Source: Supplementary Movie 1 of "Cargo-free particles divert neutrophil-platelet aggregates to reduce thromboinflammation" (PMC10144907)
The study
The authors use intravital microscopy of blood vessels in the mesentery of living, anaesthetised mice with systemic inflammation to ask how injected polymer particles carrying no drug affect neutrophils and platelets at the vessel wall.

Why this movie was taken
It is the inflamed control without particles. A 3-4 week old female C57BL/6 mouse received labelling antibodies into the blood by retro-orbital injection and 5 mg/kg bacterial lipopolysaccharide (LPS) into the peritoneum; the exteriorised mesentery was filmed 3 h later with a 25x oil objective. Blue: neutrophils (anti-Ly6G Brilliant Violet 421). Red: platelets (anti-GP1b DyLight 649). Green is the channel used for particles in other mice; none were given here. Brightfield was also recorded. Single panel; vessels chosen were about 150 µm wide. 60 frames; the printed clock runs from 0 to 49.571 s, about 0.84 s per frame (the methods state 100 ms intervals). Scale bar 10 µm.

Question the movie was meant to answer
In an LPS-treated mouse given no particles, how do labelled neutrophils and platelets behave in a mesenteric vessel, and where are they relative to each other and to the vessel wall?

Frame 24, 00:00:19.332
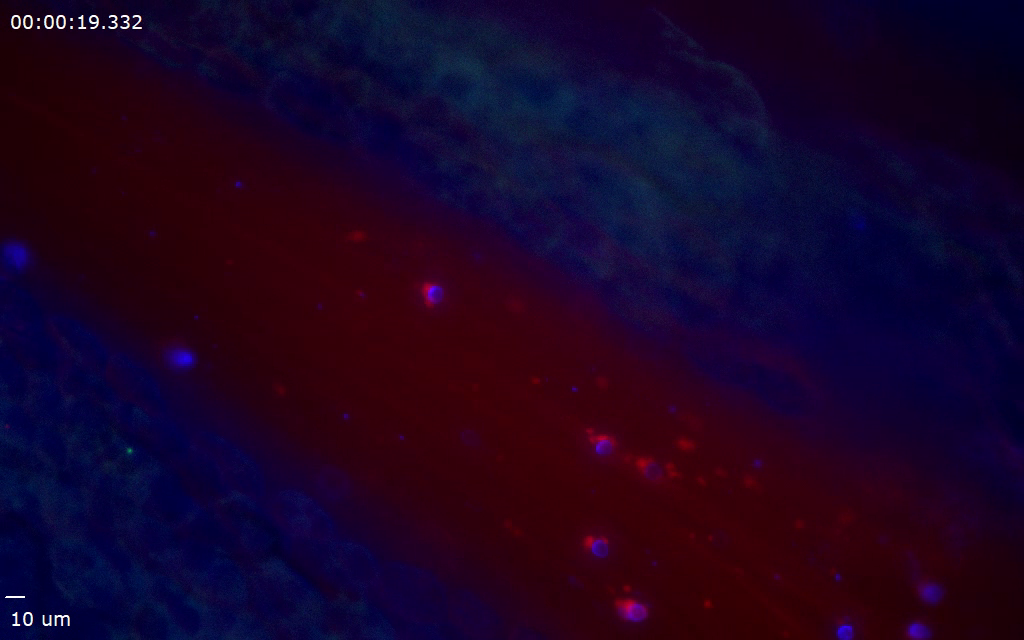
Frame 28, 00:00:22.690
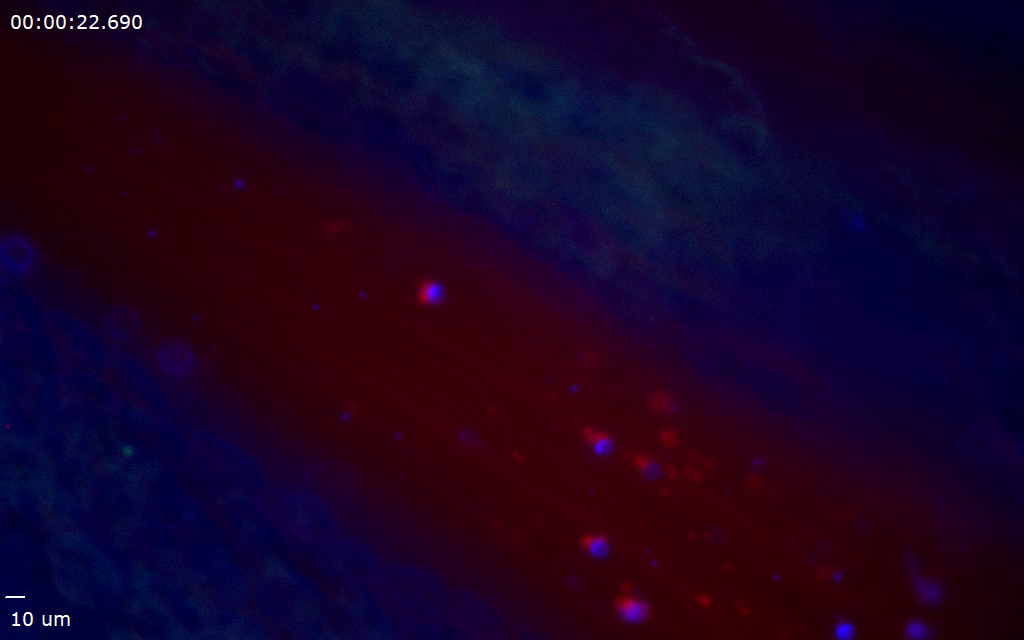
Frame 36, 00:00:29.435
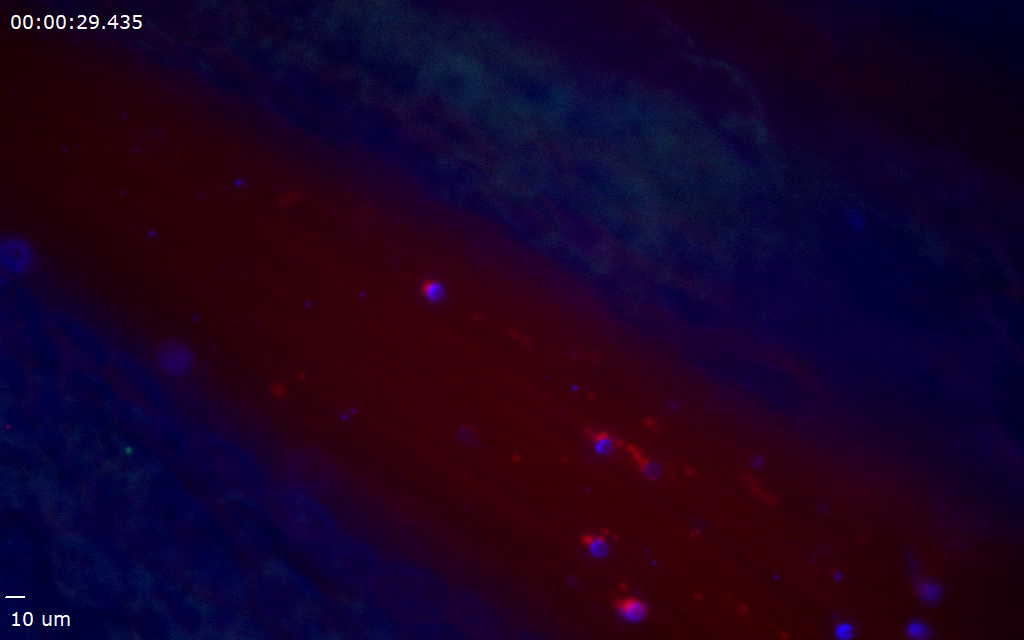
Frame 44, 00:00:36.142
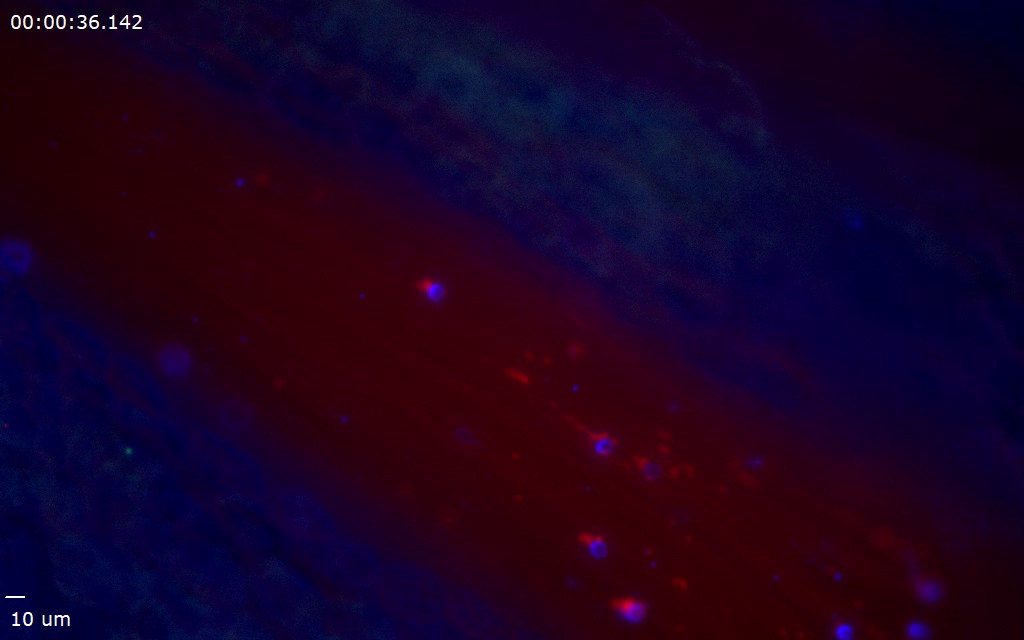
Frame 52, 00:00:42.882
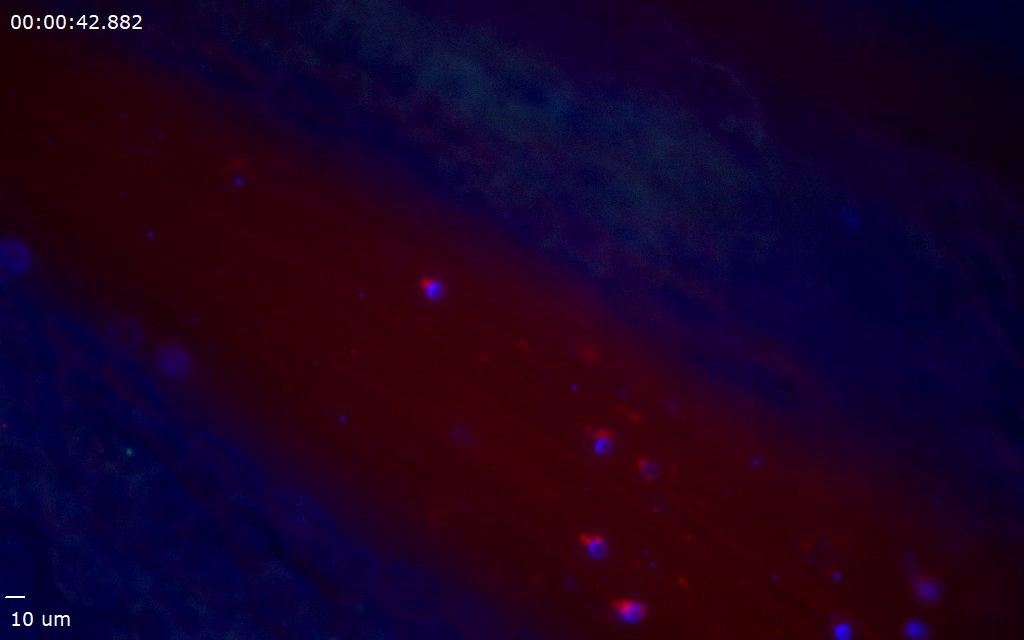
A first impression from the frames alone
A loose platelet aggregate is handed from one arrested neutrophil to the next and then partly released. In the frames, GP1b-positive platelets clump on the dimmer neutrophil at about 25-27 s, stretch across the gap at 29.4 s, crowd the brighter neighbour at 31-32 s and trail off it at 33.6-36 s. Neither neutrophil moves. P-selectin-PSGL-1 and Mac-1-GP1b bonds are known candidates. My inference is that adherent neutrophils act as relay posts that hold an aggregate and then release it, rather than as end points of capture. A chance pass along the same streamline remains possible.

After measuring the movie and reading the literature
Platelet clump creeps past two stuck neutrophils
Once in one inflamed mouse vein, a platelet clump slid over a stuck neutrophil, stretched, reached the next and drifted off; whether the neutrophils truly caught and released it is untested.

The deciding test could not be run here: how long matched clumps dwell on neutrophils and on bare wall, filmed fast and with adhesion blocked. What follows rests on 1 clump, 2 neutrophils and 1 movie.

The event is real. A bright GP1b-positive clump reaches the dim upstream neutrophil at frame 29-30, runs round its margin over frames 31-33, stretches toward its neighbour at 36-37 (from about 8-9 to 12-15 um), sits on the brighter neighbour at 38-39, trails off it at 40-42 and is clear by 43-44. The kymograph shows a near-continuous diagonal crossing two fixed bands. Red signal falls back at the first cell before it rises at the second, with brightness roughly conserved. The cells share only slight drift, and no Ly6G-bright cell travels with the clump. The weak link is a 27-pixel jump between frames 37 and 38. The first reader's times were right.

Whether the neutrophils act as relay posts is open. Against it, the cells lie within about 2 degrees of the flow direction, so a clump leaving one would meet the other by geometry. Pooled platelet tracks in this movie are no slower near cells (2.5 um/s) than far from them (2.1 um/s), and in Movie 3 a platelet cluster creeps over wall and passes beside a neutrophil without being held. For it, this clump was slower on the two cells (3.0-3.6 um/s, 4 steps) than on average elsewhere (about 6.8 um/s, 8 steps), jumped at 16 um/s and left at about 14 and then 30 um/s. The pooled test also misses fast steps and lost the clump at its jump, and Movies 4 and 8 point toward slowing, with few or contaminated tracks. The measurements therefore disagree.

No handover was confirmed in the 5 other movies opened, but only 3 were tracked, and several flagged tracks in Movie 8 were not checked. The best candidate there was a rolling neutrophil carrying platelets.

The source paper gives stills and counts (Figs 4 and 6, supplement text); Fig. 7 was not opened. The nearest paper opened, PMC6828708, reports platelet aggregation downstream of neutrophils in LPS-inflamed venules and tethered platelets reaching downstream artificial bumps. What remains new is one in vivo example in which the clump leaves.

My judgement: 55% a creeping wall clump with incidental or brief contacts, 30% genuine catch and release. Bonds, tethers and function are untested.

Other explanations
(1) Neutrophils as brief catch-and-release posts (about 30%). For: the slowing, stretch, jump and fast departure listed above; in vitro precedent PMC6828708. Against: 1 event; it also slowed in the gap (0.7 um/s, though the centroid of an elongating clump is unreliable); pooled main-movie tracks show no slowing near cells.
(2) Clump on a VWF or DNA filament (about 8%). For: beaded platelet rows at f5-10 away from neutrophils. Against: nothing labels VWF or DNA, so untested.
(3) Different platelets at the two cells (about 4%). Against: near-continuous diagonal and roughly conserved flux; weak link is the 27 px jump at f37-38 with 0.84 s sampling.
(4) Platelets on a moving leukocyte (about 3%). An Ly6G-bright cell is excluded; an unlabelled one is not.

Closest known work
PMC6828708 (Puhr-Westerheide 2019, opened, passages): in LPS-inflamed mouse cremaster venules (after photochemical injury) platelets aggregate downstream of adherent neutrophils; on artificial bumps mimicking neutrophils, platelets are captured, move to the downstream face, form tethers and 'were also observed to adhere to downstream bumps'. Same: capture, movement to the wake, tether, next obstacle. Differs: bumps in vitro, minutes, thrombus growth. Left as new: one in vivo example, without photochemical injury, in which a clump passes two living neutrophils in about 11 s and leaves.
PMC5116072 (abstract only): activated platelets bind intravascular neutrophils by P-selectin/PSGL-1.
PMC1550823 (abstract only): platelet rolling and sticking in venules of septic rats.
PMC10144907 (source, opened).

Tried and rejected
Focus, saturation, repeated frames and drift as causes; an Ly6G-bright carrier cell. Pooled speed test: main 2.5 near against 2.1 um/s far, no slowing; Movie 3 3.0 against 2.1, no slowing; Movie 8 2.3 against 6.2 and Movie 4 1.3 against 6.8 (only 4 far steps), slowing, so the movies disagree. Weaknesses: listed static cells include false ones (35 main, 92 Movie 8), resident platelets jitter, Movie 8 tracks include blue cells, the linking gate misses fast steps, and the tracker split the positive case at its 27 px jump, so this test cannot exclude holding. Paired near/away speeds in the main movie: slower near in 4 of 7 tracks, faster in 2, equal in 1. A later smaller passage between the same cells (f45-52) is suggestive only. A check returned no output. Movie 2's file shows many blue cells though its legend says none, so it was not used as a negative control. Movie 6 showed no clumps or neutrophils in 4 frames and cannot test the claim.

